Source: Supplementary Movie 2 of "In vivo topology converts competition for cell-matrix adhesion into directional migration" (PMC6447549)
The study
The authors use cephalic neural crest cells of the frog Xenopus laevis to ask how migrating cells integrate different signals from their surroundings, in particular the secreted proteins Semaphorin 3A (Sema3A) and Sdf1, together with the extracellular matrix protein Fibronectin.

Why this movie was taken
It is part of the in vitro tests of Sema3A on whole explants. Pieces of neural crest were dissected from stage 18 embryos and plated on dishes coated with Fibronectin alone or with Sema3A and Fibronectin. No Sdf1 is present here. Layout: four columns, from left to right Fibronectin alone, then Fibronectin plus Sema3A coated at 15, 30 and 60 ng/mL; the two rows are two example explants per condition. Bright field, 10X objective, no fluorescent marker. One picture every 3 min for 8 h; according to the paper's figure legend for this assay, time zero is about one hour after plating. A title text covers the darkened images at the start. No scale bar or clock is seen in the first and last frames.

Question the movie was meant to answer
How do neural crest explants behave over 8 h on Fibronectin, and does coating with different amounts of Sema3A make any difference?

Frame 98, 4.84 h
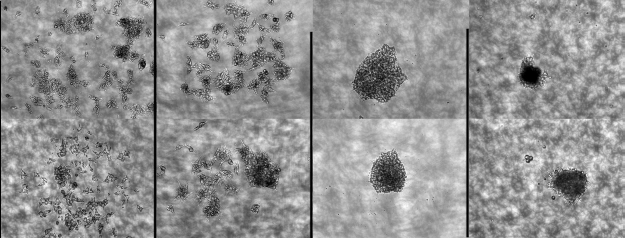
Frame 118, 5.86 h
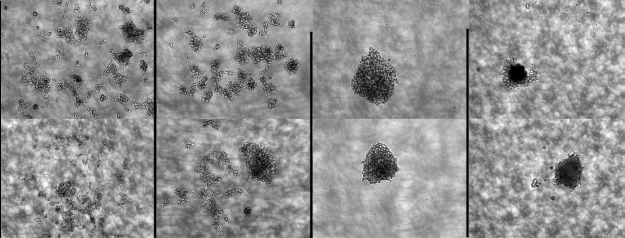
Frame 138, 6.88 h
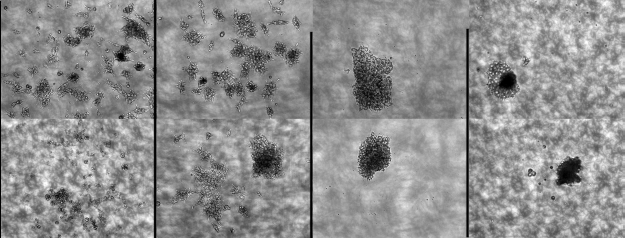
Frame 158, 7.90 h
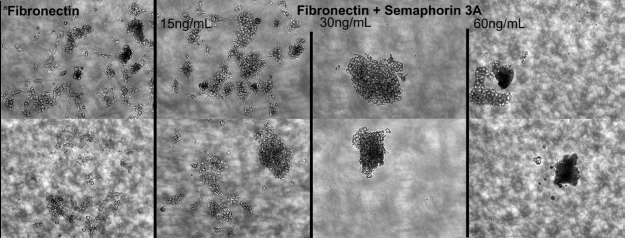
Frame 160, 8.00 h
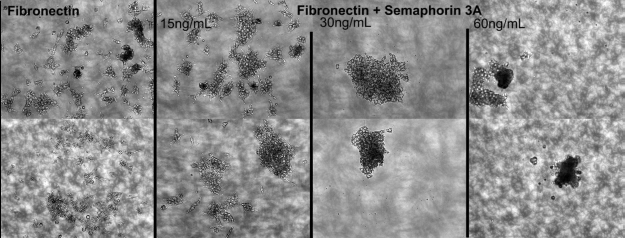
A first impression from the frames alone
Late one-sided escape at the highest dose, with the thick core carried along and then left behind. Frames: the group stays an opaque, rounded mass for over five hours and travels toward one side. From about 5.6 h a pale skirt widens into an apron several cells wide. The core follows until about 6.5 h, then stays at the rear edge. From about 7.2 h the apron opens into two arms that reach the field edge. A small cluster is left at the trailing side from about 6.1 h. Established: Sema3A lowers Rac activity and adhesion, and crest explants on 60 ng/mL do not usually disperse. Inference: basal cells may desensitise (for example by receptor internalisation), strip or degrade the coating, or lay down their own matrix. The core may then be passive cargo. The one-sidedness is unexplained, since the coating is meant to be uniform.

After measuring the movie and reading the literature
Late crawling sheet leaves its thick core behind
One clump of frog neural crest cells on the most inhibitory coating drifted for hours as a compact mass and then spread a thin sheet to one side that began to pull away from its thick core; late breakout at this dose was seen in 4 of 7 clumps, but this one-sided sequence in only 1 of 7.

Untested first: no receptor, coating, adhesion or cell-identity readout exists for this explant, so its cause is inference, and one explant cannot explain a direction.

What is seen is solid. The upper neural crest explant on 60 ng/mL Sema3A is a compact mass with constant outline (about 760-870 px) until about 5.6 h. From about 4 h core and rim move left together, 33 px in 2.6 h. The rim then widens; at about 6.5 h the core almost stops while the thin sheet goes on, their horizontal separation grows from 2 to 11 px, and the outline doubles. A gap opens and the sheet forms a C that reaches the panel edge at about 7.7 h. The core trails rather than being abandoned: it still touches one arm. A jump at frame 42 makes earlier travel unusable, but specks are fixed afterwards, so the movement is real.

How unusual is it? Of seven explants on this dose without added Sdf1 or Mn, four break out late: this one and three of three in Movie 12. The other three do not. Only one of seven is one-sided with a core first carried and then dropped; in Movie 12 two cores dissolve instead. Two of four Sema3F explants shed a thin sheet from a dark core, early rather than late. The paper's Fig. 3c already plots late area growth in 47 explants, and Fig. 7l agrees.

The best reading, about 60%, is delayed spreading of a weakly adhering aggregate. The source shows that Sema3A weakens adhesion and that forcing adhesion restores dispersion, and a thin film leaving a thick core is known for other cell aggregates. I had thought early lopsidedness set the direction; the numbers oppose that. The rim was offset to the lower left at frames 60-80, but the offset vanished by frames 95-116 and reversed at 119-125, before the escape. The sheet simply continues the direction of travel, which is itself unexplained; patchy coating is open.

Desensitisation or clearing of the coating would predict late spreading elsewhere. The evidence is mixed: the upper 30 ng/mL explant regains about 20% and then stays flat, the lower gains about 9%, and the lower 60 ng/mL explant does not spread.

In the passages and figures read, the shape change is not described; the Fig. 3b still resembles the non-escaping explant. What remains new is one well-seen sequence: modest interest.

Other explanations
(a) Patchy coating at this spot: explains one-sidedness in 1 explant; Sema3A is adsorbed first, Fibronectin on top [17]. Not tested and not excluded; about 20% for direction. Late breakout in 3 of 3 in Movie 12 [32] speaks against it for lateness in general. (b) Desensitisation or removal of coated Sema3A by basal cells: would explain lateness; no receptor or coating readout. About 20% as a contributor. (c) Maturation of the crest despite Sema3A: fits the authors' remark that high-dose explants look younger [27]; about 30% as a contributor. Both (b) and (c) predict late spreading elsewhere in the same movie: upper 30 ng/mL, which had shrunk from 5469 (f60) to 2886 px (f130), regains 3469 by f140, then stays flat to 3457 [24, 31]; lower 30 ng/mL gains only about 9% (1616 at f125 to 1769 at f160) [31]; lower 60 ng/mL none [8]. So support is weak and mixed. (d) Core is non-crest or dying tissue: dark lumps never spread in 2 of 4 Sema3F panels [13, 21]; against, two cores in Movie 12 flatten (372 to 90 and 486 to 42 px [31]) and this one shrinks. About 20%. (e) Stage drift: excluded after f42 [19]. (f) Neighbour outside the crop attracting the sheet: cannot be tested, about 10%. Rivals (a)-(d) and (f) are not mutually exclusive with delayed spreading.

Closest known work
Nearest opened: PMC6447549 (source, opened at passages [3, 17] and figures): same assay, late area growth at 60 ng/mL plotted; shape not described. PMC8714065 (opened at passages [35]): Xenopus crest on 60 ng/mL Sema3A then Fibronectin; controls 'unable to disperse', Piezo1 loss restores migration; no one-sided late escape in the passages read. PMC5691206 (opened at passages [36]): an aggregate on fibronectin puts out a monolayer 'precursor film' fed by the core; same film-from-core geometry, but sarcoma cells, no semaphorin, expansion around the aggregate. PMC11285874: only its opening was seen in a search [37]. From memory, not found in search [28], a lead only: aggregates that migrate one-sidedly ('giant keratocytes'). What is left as new: the one-sided, tow-then-lag sequence in one crest explant on Sema3A.

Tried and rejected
Early lopsidedness as the cause of direction: withdrawn, the offset fades and reverses before the escape [19]. Stage drift: excluded after f42 [19]. Mottle as drift reference: rejected, it is optical [7, 12]. Travel before 2 h: not interpretable because of the f42 jump [2, 7]. First segmentation with text label [12]: replaced by [19]. Automatic areas of Fibronectin controls after f14 and of the middle Movie 12 explant: mask saturates or fluctuates on mottle (middle dark area does not fall, 460 to 482 px [31]); the breakout there is by eye only [32]. Automatic Movie 4 sheet tracking: merges with mottle [31], so by eye [13, 21]. 'Unique late escape': rejected, 4 of 7 [1, 32]. Searches for Sema3A adaptation in crest gave nothing direct [26, 30], which is not proof of absence.

